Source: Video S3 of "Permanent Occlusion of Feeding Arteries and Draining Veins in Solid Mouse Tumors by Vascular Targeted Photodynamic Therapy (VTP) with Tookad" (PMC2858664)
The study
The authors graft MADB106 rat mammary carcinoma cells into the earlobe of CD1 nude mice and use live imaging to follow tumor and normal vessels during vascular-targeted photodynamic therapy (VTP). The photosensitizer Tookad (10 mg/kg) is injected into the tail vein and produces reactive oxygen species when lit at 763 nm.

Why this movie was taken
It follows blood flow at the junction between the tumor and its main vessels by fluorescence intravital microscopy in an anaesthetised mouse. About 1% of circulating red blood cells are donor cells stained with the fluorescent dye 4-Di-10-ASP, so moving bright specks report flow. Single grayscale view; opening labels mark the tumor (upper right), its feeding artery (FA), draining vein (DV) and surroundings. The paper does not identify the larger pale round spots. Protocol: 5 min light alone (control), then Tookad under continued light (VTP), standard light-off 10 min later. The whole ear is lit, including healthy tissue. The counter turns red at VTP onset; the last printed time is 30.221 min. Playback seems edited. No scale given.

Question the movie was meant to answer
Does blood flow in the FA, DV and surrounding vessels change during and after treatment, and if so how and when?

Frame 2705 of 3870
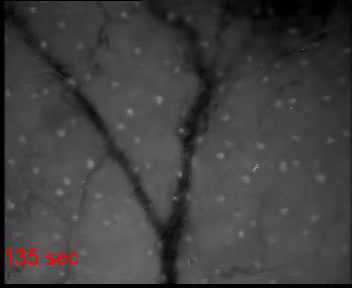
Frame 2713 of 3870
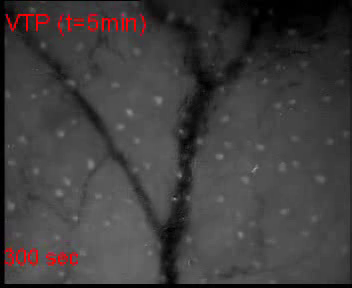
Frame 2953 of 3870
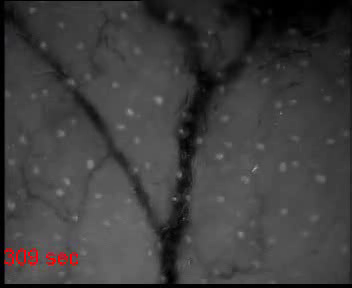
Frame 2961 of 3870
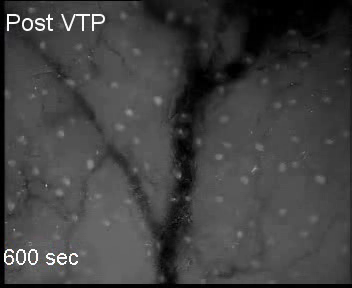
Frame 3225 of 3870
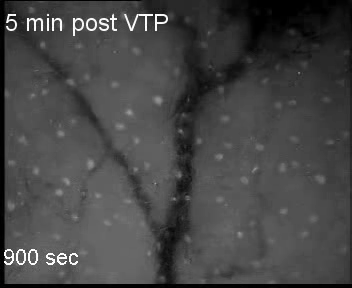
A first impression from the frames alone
The emptied vein refills and its blood creeps backward toward the tumor. Seen: the DV is thin and draining toward the ear base at 120-135 sec. At 300-309 sec it is wide and dark, and its pattern moves slowly toward the tumor while the FA has no visible column. Inference: with arterial pressure lost, skin drainage may back up into a relaxing tumor vein. A full vein after treatment would then not mean perfusion, and blood could still carry oxygen, drug or cells into the tumor from the venous side.

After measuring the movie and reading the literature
Tumor vein refills and flows backward after treatment
After the artery feeding a mouse ear tumor shuts down, the vein that drains it is found refilled and, at five minutes, carrying blood slowly backward toward the tumor, a reversal that the source paper itself reports, plots and interprets.

When the artery feeding this ear tumor closes, the vein that drains it first empties. At 120-135 s it is about half its starting width and still drains toward the ear base at about 11 px/s in its lower part. The next clip, at 300 s, shows it wide and dark again, at roughly 70% of its starting darkness, with its contents moving toward the tumor at about 5 px/s in both halves, in 5 of 5 windows. Background is nearly still, the field does not drift, and the pattern is broad and persistent. The observation is confirmed for one vein in one animal. The refilling itself was not filmed.

Where does the blood come from? At 300-309 s the upper skin vein moves toward the junction, a stream crosses to the tumor vein, and the trunk drains down. That supports skin drainage backing up. Against it, the skin vein just before the junction shows no measurable motion by kymograph, and a first fit there was not significant. Pressure loss as the driver is inferred; no occlusion or pressure test exists.

Later clips do not show simple sustained reversal. The vein wavers at 600 s (3 of 5 windows forward), reverses at 900 s (5 of 5) and is nearly still at 30 min (6 of 7 zero). At 30 min skin line and trunk run away from the ear base, which I cannot explain, since artery and vein are not separable there. This is less steady than the legend's statement that reversal remained to 30 min.

Whether backflow reaches tumor capillaries is not measurable here: motion above the confluence is too faint. Delivery of oxygen or drug is untested at 5 min and finds no support after full treatment: moving cells vanish from surface tumor vessels in S2, and Gd-DTPA given about 20 min after VTP is excluded.

This is not a new finding. The legend says reversed venous flow was evident at 5 min, the Results report it in all monitored cases, Figure 3A plots it, and the Discussion explains it by lost arterial supply and proposes flow into open capillaries. Vein reversal after vessel ablation is known in skin (PMC11021487). What remains is modest: the vein's width, the likely inlet at 5 min, and an unsteady later course. None of 4 other movies opened could test the reversal.

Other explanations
1. Drift or codec crawl: against, drift is 0.1 px or less and background paths are nearly still. Probability 0.02.
2. Aliased fast forward flow: against, the pattern is broad, non-periodic and correlated over three intervals, and the trunk moves the other way under the same sampling. Probability 0.02.
3. Intermittent to-and-fro flow rather than sustained backflow between 5 and 30 min: for, 600-609 s wavers and 30 min is near zero; against, 300 and 900 s are each 5 of 5 toward the tumor. Probability 0.4.
4. Blood passes into the other limb or a dilating dead end, with little reaching tumor capillaries: motion in both limbs is unresolved; vein width is flat while blood moves, so if the end were blind something above would have to keep filling. Probability 0.4.
5. FA spikes refilled the DV during the unfilmed gap: Fig 3A shows FA and DV spikes until about 5-6 min; this would explain fullness, not direction. Probability 0.3 as a contributor.

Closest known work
Nearest, opened: PMC2858664 (the source). Same movie and same reversal, stated, plotted and explained. Left over: DV width and the inlet at 300-309 s in one animal. Also opened (passages): PMC11021487, laser ablation of skin vessels reverses flow in a vein branch and in an artery fed by collaterals; same principle, no tumor or photosensitizer. Seen as search entries only: PMC8156646 (retrograde perfusion of isolated lungs and vessels) and PMC2362794 (BPD-PDT stasis by intravital microscopy; reversal not checked). The source cites refs 10 and 49 for reversed or alternating flow in tumors; not opened.

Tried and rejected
Lag correlation of light-control and early VTP clips: flow too fast for kept frames, peak locked at or near zero, so no baseline speed or percent-of-baseline is given. Tracking above the confluence: blocked by compression and low contrast. Multi-lag fit on the lower skin vein: not significant at 300-309 s; replaced by a one-interval test, significant in the upper half only. DV kymograph in S5: fit gave 0 in all clips, dominated by static structure and jumps, so no velocity is claimed. A source switch to the trunk by 30 min was dropped as a claim, because artery and vein cannot be separated there.

